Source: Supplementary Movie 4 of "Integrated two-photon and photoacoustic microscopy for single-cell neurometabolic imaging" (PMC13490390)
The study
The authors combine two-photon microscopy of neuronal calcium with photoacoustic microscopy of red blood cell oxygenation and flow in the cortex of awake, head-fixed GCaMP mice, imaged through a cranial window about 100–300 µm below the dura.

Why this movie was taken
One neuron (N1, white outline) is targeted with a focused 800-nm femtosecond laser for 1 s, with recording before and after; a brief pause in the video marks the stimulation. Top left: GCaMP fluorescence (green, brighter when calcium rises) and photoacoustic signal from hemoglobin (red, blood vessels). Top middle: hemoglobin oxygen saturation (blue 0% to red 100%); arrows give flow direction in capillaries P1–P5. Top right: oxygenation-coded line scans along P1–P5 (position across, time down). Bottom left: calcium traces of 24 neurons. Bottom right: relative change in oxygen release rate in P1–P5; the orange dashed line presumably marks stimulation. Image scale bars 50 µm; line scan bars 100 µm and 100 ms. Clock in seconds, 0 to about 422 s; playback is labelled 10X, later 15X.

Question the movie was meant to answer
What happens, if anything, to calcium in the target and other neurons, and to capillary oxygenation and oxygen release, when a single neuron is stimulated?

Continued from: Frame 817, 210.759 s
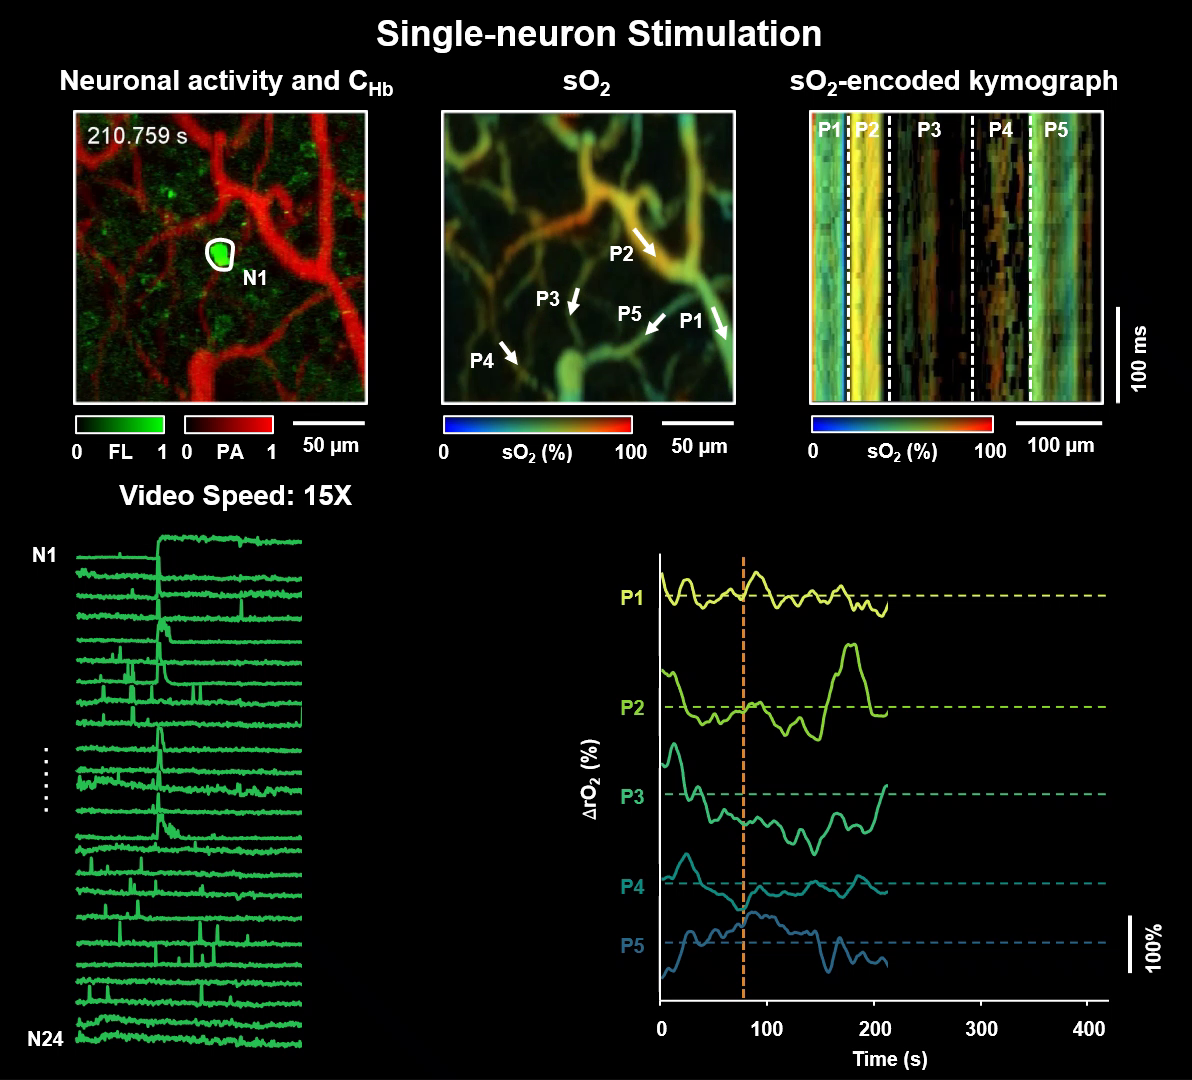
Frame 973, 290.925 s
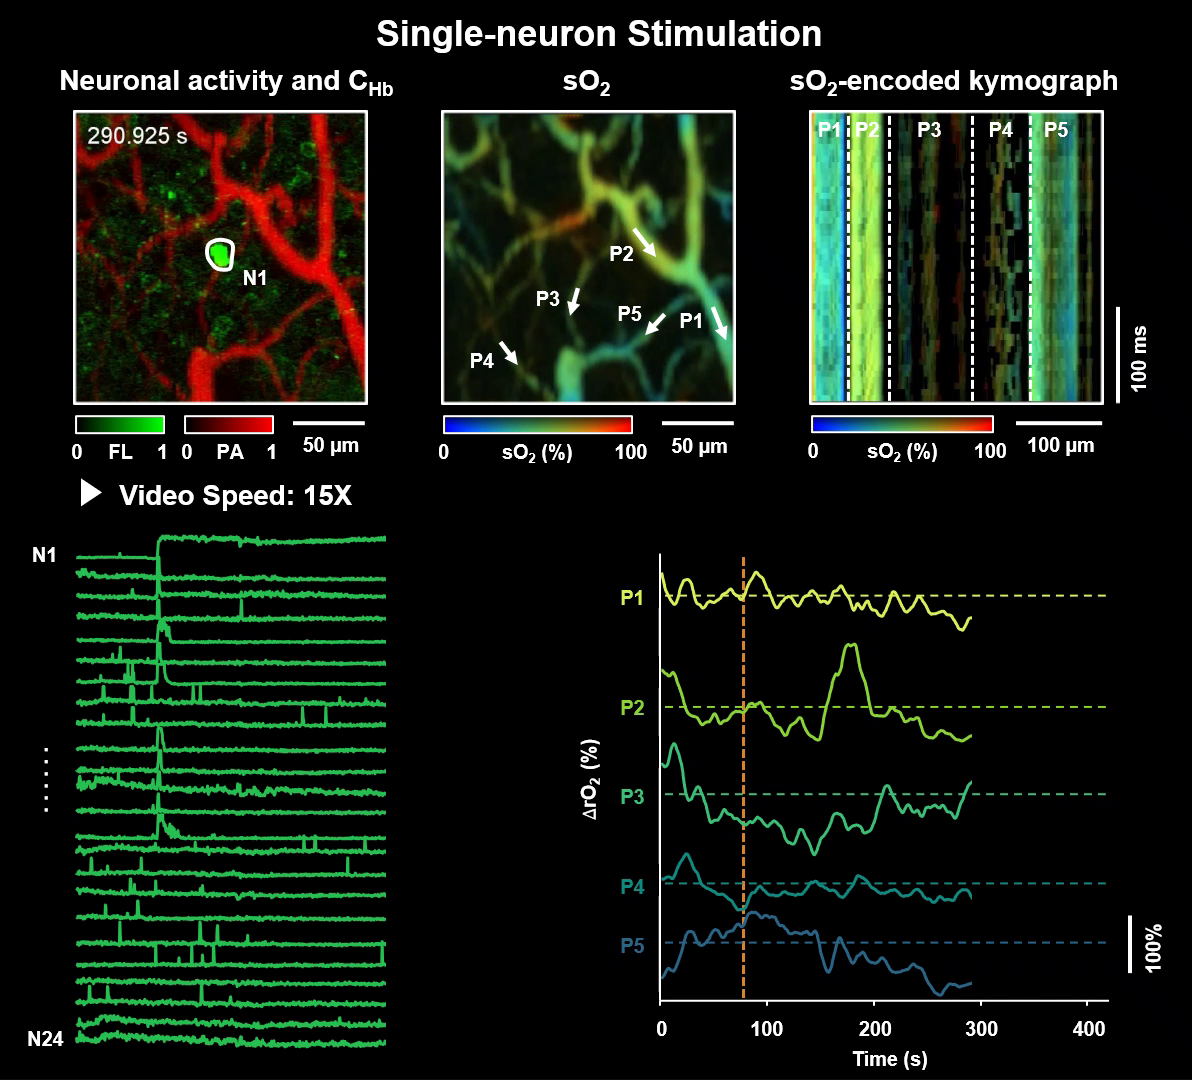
Oxygen release now sinks in four of the five capillaries, long after the stimulated calcium rise has ended in N1's neighbours. It falls to about −90% in P5 near 260 s, to nearly −60% in P1 and P2 near 280 s, and to about −30% in P4 near 255 s, before partial rebounds in P1 and P5. P3 instead ends about 20% above reference.

Blood saturation does not fall with it. Hemoglobin is briefly better oxygenated over the whole vessel map at about 210-222, 248-258 and 266-269 s, by 4-7 points, and each time returns to its resting level; at the end P1, P2, P5 and the wide trunk are about as saturated as before the pulse. The decline is therefore unlikely to come from poorer blood arriving from upstream. Slower red-cell flow, or less oxygen extracted on each pass, fits better, and four branches falling together suggests a shared component such as a slow change in arteriolar tone, although P3 shows that local redistribution continues. The brief field-wide saturation rises could reflect arousal, breathing or shared measurement drift.

Spontaneous calcium transients persist in a few neurons, so the network is not silenced. N1's plateau holds over 210 s after the pulse, without visibly recruiting neighbours, so a link between N1 and this late decline is unproven.

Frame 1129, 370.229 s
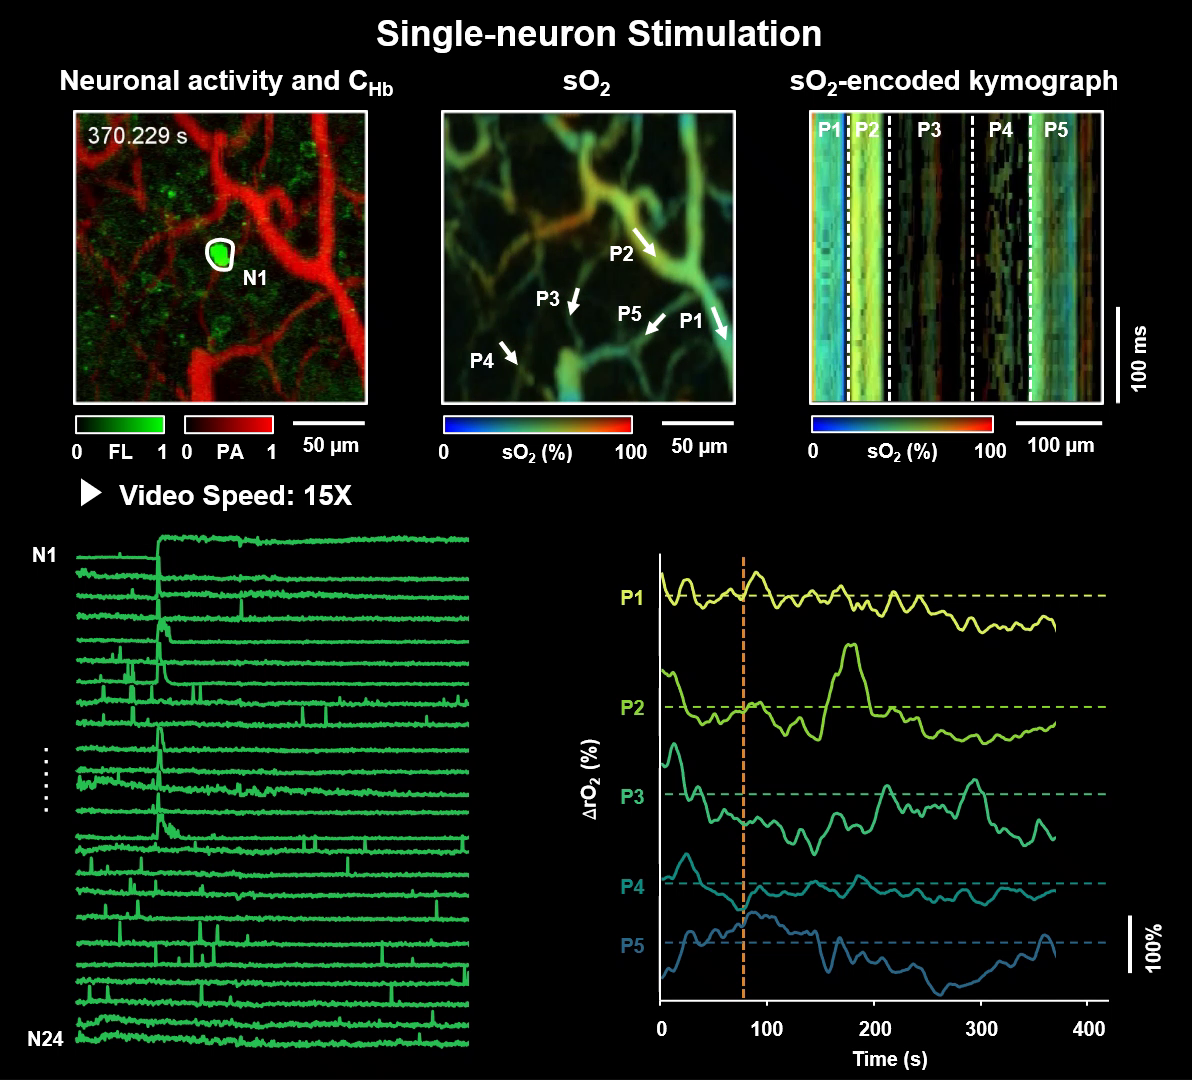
The late fall in oxygen release is partly reversing, but each capillary recovers on its own schedule. P5 climbs from about −75% to slightly above reference near 360 s, then dips again. P2 first slips to about −60% near 305 s and then recovers slowly to about −30%; P4 wavers between about −35% and −10%, while P1 stays roughly 35-65% below reference. P3 moves the other way, from about +25% near 295 s to nearly −90% by 340 s, with only a brief rebound.

Blood saturation does not track this recovery. It rises by about 5 points across the whole vessel map near 338-343 s and is back at its usual level when P5's release peaks, so better-oxygenated inflow is not what lifts P5. Changed red-cell flow or extraction along P5 is likelier, though neither is resolved here. Uneven recovery favours red cells shifting between branches, probably alongside slow changes in upstream tone. In other mouse cortex work, slow oxygen fluctuations of this kind are largely not explained by neural activity and partly arise from uneven red-cell passage (PMC8282088).

Neuronal activity does not explain these swings: the traces show only a few isolated calcium transients. N1 remains filled nearly 295 s after the pulse, so its constant state alone cannot account for capillaries that change in opposite directions.

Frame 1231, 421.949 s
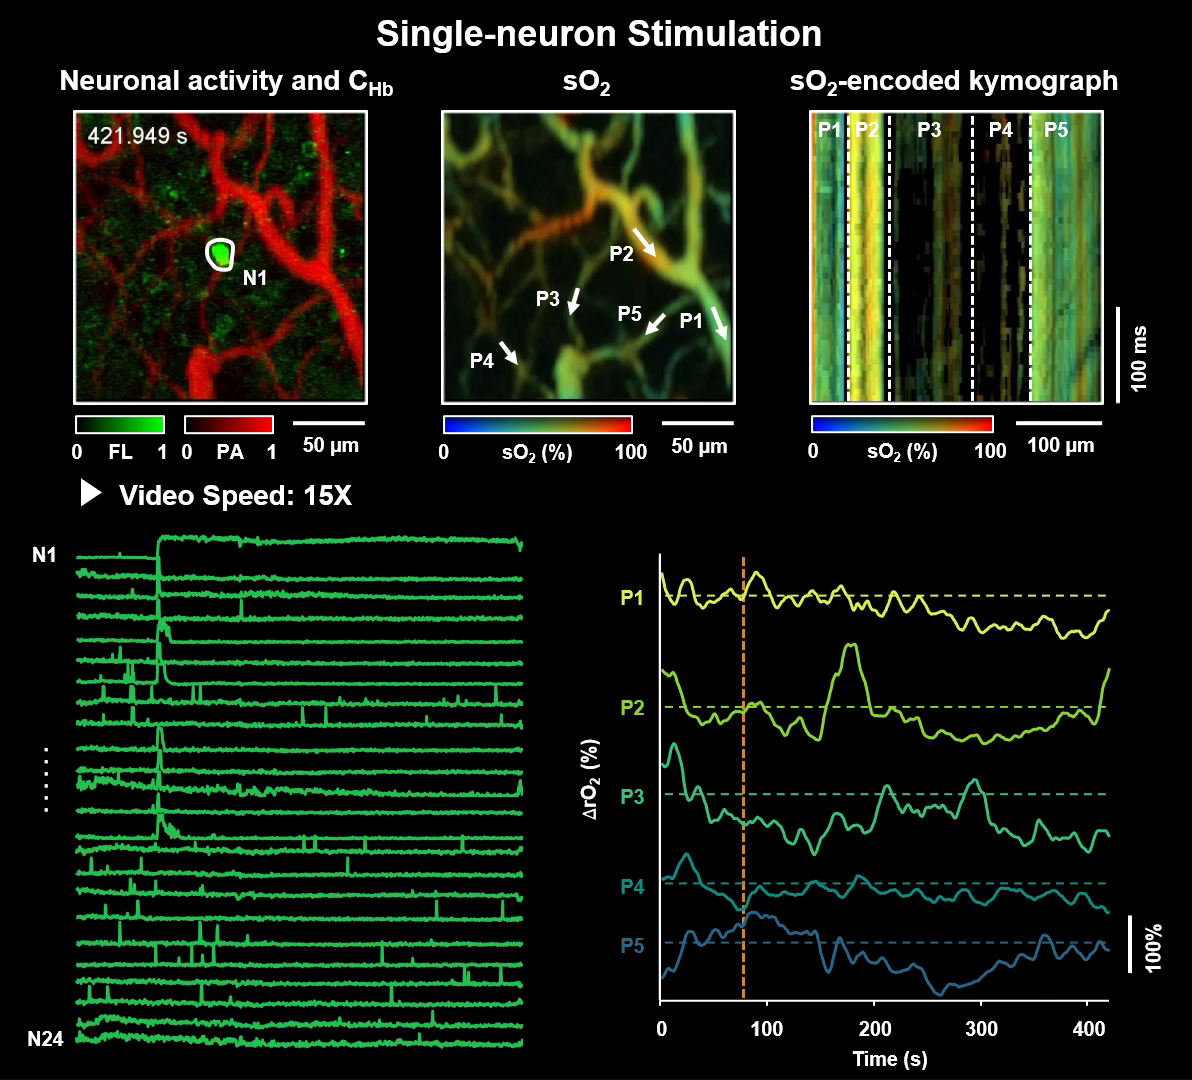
The microcirculation ends the recording with another upswing, in P2 and P1, which follows a small cluster of calcium transients. Four neurons that had not joined the laser response fire between about 396 and 404 s, and hemoglobin saturation rises by about 7 points across the whole vessel map at 402-407 s. P2's oxygen release, which had crept up to about −5% near 393 s and slipped back to −30% by 405 s, then jumps to about +65%. P1 bottoms near −75% around 375 and again near 400 s and recovers to about −25%. P3 and P4 end at about −70% and −50%, so the gain is not shared.

This order fits a brief arousal that excites some neurons and raises flow upstream, but four cells are few and the link is a guess. Saturation rises again field-wide from 419 s, as the vessel image becomes jagged and several calcium traces flick together. That suggests movement, which often accompanies arousal but could also distort these last values.

Nearly 345 s after the pulse, N1 remains filled while its neighbours rest or fire sparsely. The movie therefore supports brief neighbour recruitment and lasting N1 disruption; a short oxygen response remains possible but no larger than resting swings, and the later vascular swings cannot be assigned to N1.

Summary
Cortical neurons spend oxygen to restore ion gradients after calcium entry and spiking, and red cells in nearby capillaries supply it. Before stimulation, a subset of neurons fired brief spontaneous transients while N1 stayed almost flat, and oxygen release already swung by tens of percent; P1, P4 and P5 even rose together near 25 s. By 76.718 s, the laser had raised GCaMP signal in N1 and in several somata within about 50-60 µm, and a few more cells brightened over the next one to three seconds. In all, 11 of 23 other traced neurons responded. Most cleared this calcium within seconds; the slowest took about 13-20 s. N1 lost its dark nuclear centre and stayed filled to 421.949 s, which fits membrane or calcium-handling damage better than prolonged firing, though neither is proven.

Oxygen release rose in P1, P4 and P5, peaking about 10-15 s after the pulse, then eased. Larger swings followed: P2 peaked near 180 s, P5 bottomed near 260 s, P1 and P2 sank together, and P3 rose and fell on its own schedule. Blood saturation stayed near its resting level apart from brief rises shared by the whole field, so changing red-cell flow or extraction, rather than poorer arriving blood, probably drove much of this.

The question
The movie answers this partly. For calcium the answer is clear: targeting N1 excited a local group of neurons transiently and left N1 persistently bright (76.718, 80.597 and 131.024 s; N1 still bright at 421.949 s). Cells that brightened only after the pulse cannot have been driven by the light directly, and the number recruited far exceeds what one firing pyramidal cell recruits in awake cortex (under 1%, PMC5911487), so released chemicals or light striking neighbouring processes probably contributed. For oxygen the answer is weak. P1, P4 and P5 rose together after the pulse, but the same three rose together by as much or more before it, and P5 was already climbing. P3, which runs past N1, and P2, about 40 µm away, barely changed; the risers were 70-100 µm away. No saturation change marks the pulse; the nearest field-wide rise came at 71-73 s, before it. Later swings (210.759-421.949 s) match or exceed this response in most capillaries, and one pulse cannot separate it from them.

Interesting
Some recruited neurons went quiet. Three cells in the upper traces fired clearly before the pulse, joined the response, then showed no clear transient, while all seven unrecruited cells that had fired clearly before the pulse fired again. One of the three is probably the cell near the trunk that cleared calcium slowly and whose beaded process reached N1's position: it fired repeatedly before the pulse and not once in the 345 s after. Its process may have crossed the laser focus. This could mean mild injury, lasting inhibition or depressed excitability. Confidence is moderate for that cell and low for the others, because resting firing is sparse. Repeated trials, sham pulses, displaced laser targets and patch recordings would test it.

P2 may follow the animal's state. Its surge after 150 s starts with a distorted vessel image and shared trace flicks at about 152-157 s; its rise after 405 s follows transients in four neurons at 396-404 s and a field-wide saturation rise, and ends with another distorted image. Arousal could dilate upstream arterioles, or motion could distort the measurement. Confidence is low to moderate; pupil and locomotion tracking with arteriole diameter would separate these.

Brief saturation rises shared by all vessels recur near 71, 211, 250, 267, 340, 404 and 420 s, unrelated to the pulse. They could reflect arousal, breathing or drift in the measurement. Confidence in the rises is high, in their cause low; recording breathing and laser energy would help.

